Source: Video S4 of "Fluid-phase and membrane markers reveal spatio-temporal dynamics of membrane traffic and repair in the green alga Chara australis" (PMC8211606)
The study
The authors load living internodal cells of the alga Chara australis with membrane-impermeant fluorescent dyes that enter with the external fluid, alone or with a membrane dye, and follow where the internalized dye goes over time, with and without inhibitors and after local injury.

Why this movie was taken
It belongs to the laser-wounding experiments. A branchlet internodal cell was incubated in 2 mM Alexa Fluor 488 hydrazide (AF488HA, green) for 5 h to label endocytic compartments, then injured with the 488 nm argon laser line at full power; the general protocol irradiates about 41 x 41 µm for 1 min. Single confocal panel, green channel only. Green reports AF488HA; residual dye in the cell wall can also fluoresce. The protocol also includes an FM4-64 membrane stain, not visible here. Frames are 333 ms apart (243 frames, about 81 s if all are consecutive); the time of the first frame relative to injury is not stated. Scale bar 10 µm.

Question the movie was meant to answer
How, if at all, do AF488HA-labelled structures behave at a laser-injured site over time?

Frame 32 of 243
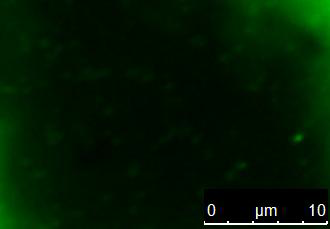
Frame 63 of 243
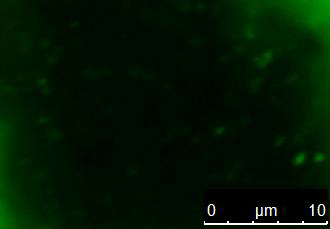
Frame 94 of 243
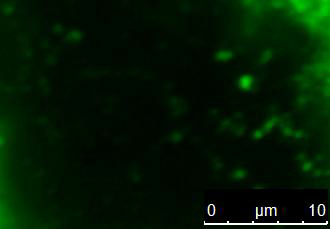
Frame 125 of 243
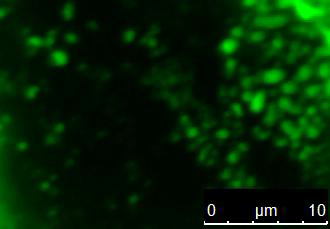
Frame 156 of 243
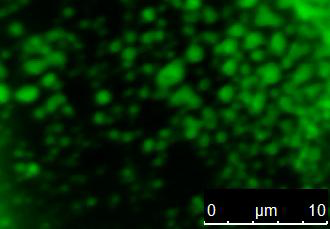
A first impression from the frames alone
Capture switches from transient visits to lasting retention, and new bodies settle beside earlier ones. Seen: until about frame 56, AF488HA bodies appear singly, dim in place and are largely gone by the next sampled frames. From about frames 63 to 94 (roughly 21 to 31 s) they begin to persist, and by frames 104 to 125 the same flank is a crowded bed with many members still in place. Many new bodies lie beside existing ones, as in the crooked chain at frames 90 to 94. Inference: the cortex may become adhesive with a delay, or arrested endosomes may help trap the next ones, which would give clustered, self-reinforcing growth. Steady supply to a uniformly sticky cortex would give random positions instead. The isolated body in the lower centre at about frames 156 to 187 shows that neighbours are not strictly required.

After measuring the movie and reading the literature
Wound endosomes fade more slowly as repair proceeds
At one laser wound in a giant algal cell, 15 of 16 early dye-filled bodies lost half their signal within 1.7 seconds without moving away, while 16 of 25 bodies arriving some ten seconds later took longer than that; why the later ones fade more slowly is not settled, and new bodies were not found to settle closer to old ones than shuffled arrival times predict.

When a Chara internodal cell is wounded, dye-loaded endosomes stop at the injured surface. The first reader saw early bodies come and go, later bodies stay, and newcomers settle beside residents, and inferred a sticky cortex or self-reinforcing trapping. Fusion, release and depth cannot be tested in this single-channel, single-plane movie, and there is only one wound.

The change with time is real here. Fading took over 5 frames to half in 1 of 16 bodies peaking at frames 25-56 and in 16 of 25 at frames 57-86 (medians 1.0 and 2.3 s). It survives brightness matching and restriction to isolated bodies. It is carried by the right flank, is uneven (shorter again at frames 74-98), and is not significant when an exponential is fitted (p=0.11). Static puncta fade far too slowly for bleaching to be the likely cause.

Transient visits is the wrong description. Early bodies hold position while fading, and 16 of 16 leave residue after 10 frames, 12 after 20, but only 4 stand out after 30 as the control level rises. Three arriving at frames 40-48 stay trackable for 60-97 frames. In unwounded movies few puncta stay put. The brief part is the bright phase. The paper says the bodies dock, appear to fuse and release their cargo, which would fit, but release is not proven by these pixels.

Why later bodies fade more slowly is open. Those that build up slowly also fade slowly (10 v 4 frames, 14 v 27 bodies). Some plainly begin as lobes that merge, yet only 6 of 14 showed two or more lobes and 4 resolved to one, so compound exocytosis cannot be the general account. Fast risers slow somewhat by half-time, not by fitted tau. A less leaky deposit, or bodies entering focus obliquely, remain possible. Fast and slow events coexist (14 of 19 fastest risers at frames 98-125 still halve within 5 frames), so there is no switch.

Settling beside residents was not found: nearest-resident distances match shuffled arrival times in all 18 configurations, though 3 of 18 medians depart from a smooth-gradient null, uncorrected. Strong attraction would usually have been detected, weak attraction would not.

Fig. 9 and both supplements were seen; no fading kinetics were found. The nearest opened paper is on mast cells, where brief bursts of endocytosed dye give way to compound events (PMC5681557). What is left as new is one measured lengthening of fading, in one algal wound.

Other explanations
1. Delayed adhesive capture (first reader). For: later bodies stay bright longer. Against: early bodies already stop and fade in place; 16/16 leave residue at 10 frames. That only 4/16 stand out at 30 frames leaves later loss of some open. About 10%.

2. Residents trap newcomers. For: arrivals accelerate (2, 16, 35, 91, 168 per 30 frames); 3/18 gradient-null medians p<0.05. Against: 0/18 against permuted arrival times. Acceleration alone also fits rising supply. Weak attraction, or joining below 0.5 µm, is not excluded. About 10%.

3. Release into a thickening, less leaky deposit. For: slower fading within rise <=2; fitted plateau rises with time (rho 0.54); large persistent pockets at frames 146-180. Against: 14/19 fastest risers at frames 98-125 still halve within 5 frames. About 30%.

4. Oblique entry into focus or bulging surface. For: slow risers could be approaching in depth; single plane. Against: field and dim puncta stay in register. Not tested directly. About 15%.

5. Bleaching as main cause: unlikely, since static puncta halve in 46-180 frames, though they may be a different dye pool.

6. Refilling of a site: post-peak increases not commoner in slow bodies to frame 86 (median 0 v 1); a real confound after about frame 98.

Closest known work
Nearest opened: PMC5681557 (mast cells). Endocytosed FITC-dextran leaves first in tiny bursts, then the pattern "gradually changed" to larger events read as compound exocytosis. Same: endocytosed fluid-phase cargo, brief events giving way to longer ones. Differs: secretory granules, antigen trigger, minutes, pH-sensitive dye, Rab5 requirement shown, no wound.

PMC8211606 (source, opened): same movie; docking, apparent fusion and release stated, no kinetics found.
PMC11795275 (beta cells, opened): single flashes read as simple, multiple and longer flashes as compound exocytosis; no wound.
PMC10161044 (wounded endothelium, opened): early endosomes exocytose near a laser wound; no slowing with time in the passages read.
PMC10667805 and PMC12086157: abstract openings only.
Klima and Foissner 2011 and Foissner and Wasteneys 2012: not returned by searches, not read; they may hold related observations.

Left as new: only the measured lengthening of fading time with arrival time, in one Chara wound.

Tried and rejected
Raw track length as dwell time: depends on threshold and brightness, and identity fails in crowding. Spread of signal as proof of release: early profile falls without clear widening (rms 4.5 to 4.9 px); late widening (4.7 to 6.6 px) is contaminated by neighbours. Self-exciting clustering: not found, limited power. Change of class mix as the whole cause: peak time still counts after rise time and brightness, although exponential tau does not show it. Lobe joining as the general form of late events: withdrawn, 6/14 at most. Not run: matched lobe counts in fast bodies; cannot be run: membrane channel, depth series, second wound.

